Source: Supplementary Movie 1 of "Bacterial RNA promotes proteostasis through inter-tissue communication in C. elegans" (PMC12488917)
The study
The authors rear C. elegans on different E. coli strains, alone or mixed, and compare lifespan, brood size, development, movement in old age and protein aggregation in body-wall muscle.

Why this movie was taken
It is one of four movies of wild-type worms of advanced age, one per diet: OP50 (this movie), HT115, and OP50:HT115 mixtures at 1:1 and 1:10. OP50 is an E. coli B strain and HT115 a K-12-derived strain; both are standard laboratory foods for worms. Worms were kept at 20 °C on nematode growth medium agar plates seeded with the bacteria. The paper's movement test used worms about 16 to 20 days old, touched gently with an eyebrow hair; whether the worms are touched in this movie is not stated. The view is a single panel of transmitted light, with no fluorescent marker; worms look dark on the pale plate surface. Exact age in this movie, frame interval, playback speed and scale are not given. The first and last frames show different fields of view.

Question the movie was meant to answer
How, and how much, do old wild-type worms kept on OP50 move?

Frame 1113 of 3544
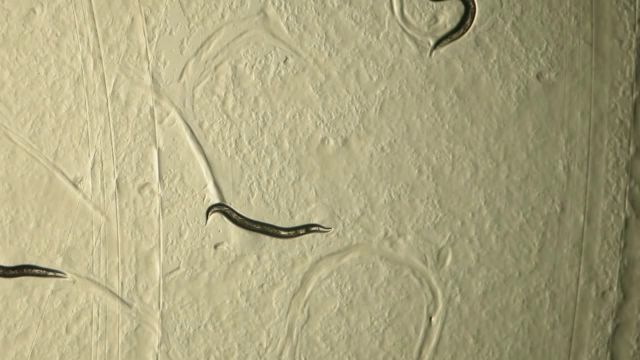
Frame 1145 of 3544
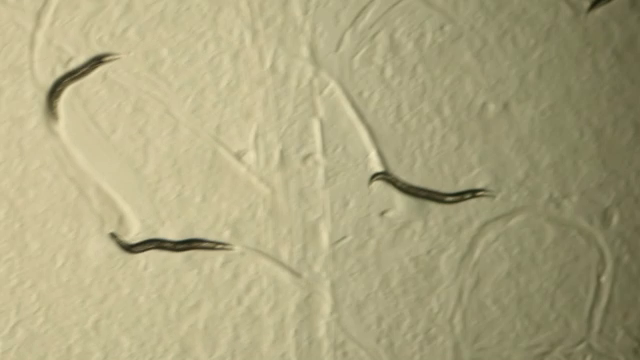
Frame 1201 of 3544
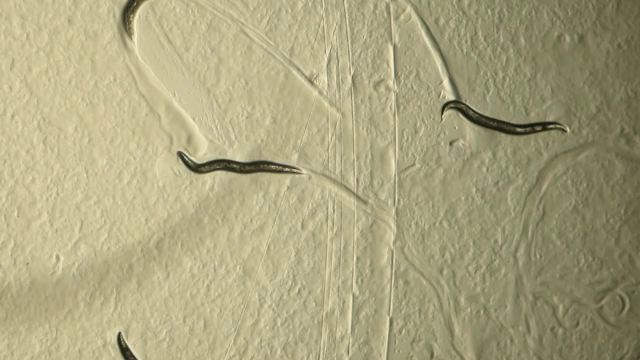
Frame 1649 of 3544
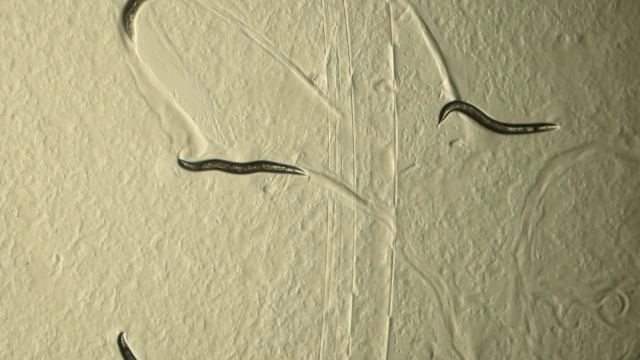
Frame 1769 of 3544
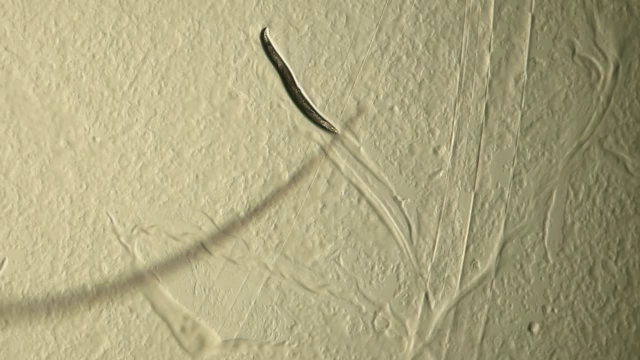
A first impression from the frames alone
Large active bends gather at one end while propagation along the body is incomplete. Across five animals the strongest repeated or sustained bending occurs at one end, usually away from the likely touch. The rest changes little or a bend travels only part way. The end reverses side in at least the hooked worm (1011-1112) and the straight neighbour (1516-1718), so alternation is not lost there. This suggests an ageing limit in passing bends backward, instead of uniform paralysis. Head identity is presumed, and weak mid-body muscle, stiffness or grip of the lawn could produce the same gradient. In other work, blocking the neck leaves head bending while waves fail to pass.

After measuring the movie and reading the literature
Old worms bend one end most, crawl little
In three of six moving old worms the bending is concentrated at one end, but in at least two worms bends still travel slowly down the body, so the movie shows the known late-life loss of movement rather than a proven fault in passing bends along.

The first reader proposed that old OP50-fed worms bend strongly at one end because ageing limits how bends pass down the body. I tested the two halves separately with curvature kymographs of seven worms here and clips from all three sister movies.

What the claim needs comes first. A propagation fault would need motor-neuron or muscle recording, a young control and a time scale, and none is available. One test that could be run went partly against my own alternative too: after touch, within OP50, how far the bend pattern shifts follows how far the worm slides only when the last worm is included (r 0.83, n=7; 0.29 without it).

One-ended bending is real in 3 of 6 moving worms: the hooked worm, its straight neighbour and the worm of frames 2521-2833, with curvature varying three to nine times more at one end than at mid-body. The worm of 1769-2129 is borderline and moves very little; the last worm does not show it. The end swings to both sides in the hooked and straight worms, and looks like the head in both. Elsewhere the head is presumed.

Failed propagation is not general. In the hooked worm a bend spreads from 9% to 28% of the body and fades from 10.0 to 2.2. In the last worm, however, a bend passes from 48% to 78%, and in the worm of 2521-2833 two bends shift back by 10-15%. Across 21 clips shift follows advance (r 0.93), but that is carried largely by sister-movie crawlers and is partly geometry, because slip-free crawling moves bends backward. It shows that crawling worms carry waves; it does not identify why others stay put. One-ended bending also occurs in 4 of 13 moving sister clips, so it is not special to OP50 (p = 0.24).

The source paper scores worms that respond but do not move as paralysed and plots the fraction, without saying where they bend. Fig. 5 holds no movement data. The nearest known result is the late-life class that moves only head or tail when prodded; swimming worms slow with coordination mostly kept before a terminal phase.

Verdict: the gradient is confirmed in half the moving worms, failed propagation in one. Ordinary late-life decline is the likeliest account; muscle weakness, stiffness, lawn grip and normal head swinging stay open. The fading bend in a single worm is the only lead.

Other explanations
Contributors can overlap, so these do not sum to one.
1. A specific ageing limit in passing bends from head to body (first reader's idea; about 15%). For: hooked bend fades (1 of 6 moving worms); the OP50-only shift-advance relation is weak without the last worm. Against: bends reach 78% in last and shift in w2521; no neural or muscle readout.
2. Weak mid-body muscle, stiff body or lawn grip (about 40% as a contributor). For: bodies lie in fixed tracks and hold one posture. Against: nothing decisive; brightfield cannot test it.
3. Ordinary head swinging in a pausing worm, or a mild touch response (about 25% as a contributor). For: paused worms swing their heads (established knowledge). Against: no young control to show it.
4. Bending ends are tails (about 5% in hooked and straight, 20% elsewhere). Against: blunt versus tapered ends. Not excluded elsewhere.
5. Tracking artefact (under 5% for one-ended bending). Against: the same bends are plain in raw frames; still clips read near zero.

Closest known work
NEAREST: PMC5770877 (opened, passages): Class C worms, close to death, move only head or tail or twitch when prodded and do not travel. Same: end-only response in old wild type. Left over: a curvature measure along the body, and the fading bend in one worm.
PMC2877737 (opened, passages): curvature matrices of swimming to day 16; slowed, coordination largely kept, then a terminal phase without locomotion. Differs: swimming.
PMC5780042 (opened, passages): optogenetic neck-muscle inhibition mostly stops head waves at the neck while the tail undulates faster. Differs: young manipulated worms; no independent tail rhythm identified here.
PMC7394451 (opened, passages): mid-body curvature stable through adulthood while speed falls.
PMC3604732 (opened, passages): head movement more irregular with senescence.
PMC12761148 (not opened, search opening only): ageing worms slow with greater body curvature.

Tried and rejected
- End width and brightness as a head test: no separation.
- Mid/anterior SD by diet (0.34 vs 0.69, p 0.016; low movers p 0.15): rejected because ends were arbitrary in sister clips; one 1:1 crawler was tracked tail-first. The end-free version shows no significant diet difference (median 3.1 vs 2.0, p 0.24). A tail-first clip flips the signs of both advance and shift, so agreement in direction is unaffected.
- Shift-advance relation as proof: weakened. OP50 only, without the last worm, whole clips r 0.78 (p 0.07), touch-free r 0.29 (p 0.57); direction agrees in 5 of 7 touch-free.
- The advance of last in a check included a stage move (22 px); rerun touch-free gives advance 14.9%, shift 27.0%, still not equal.
- First peak tracking had the wrong curvature sign; discarded, redone.
- First sister-movie run returned nothing; redone. Clips at 220-535, 680-995 and 2212-2675 of the 1:10 movie were left out: tracking merged with lawn edge or hair.
- Clips are not all independent worms (two 1:1 clips may be one animal; dropping one leaves r 0.93).

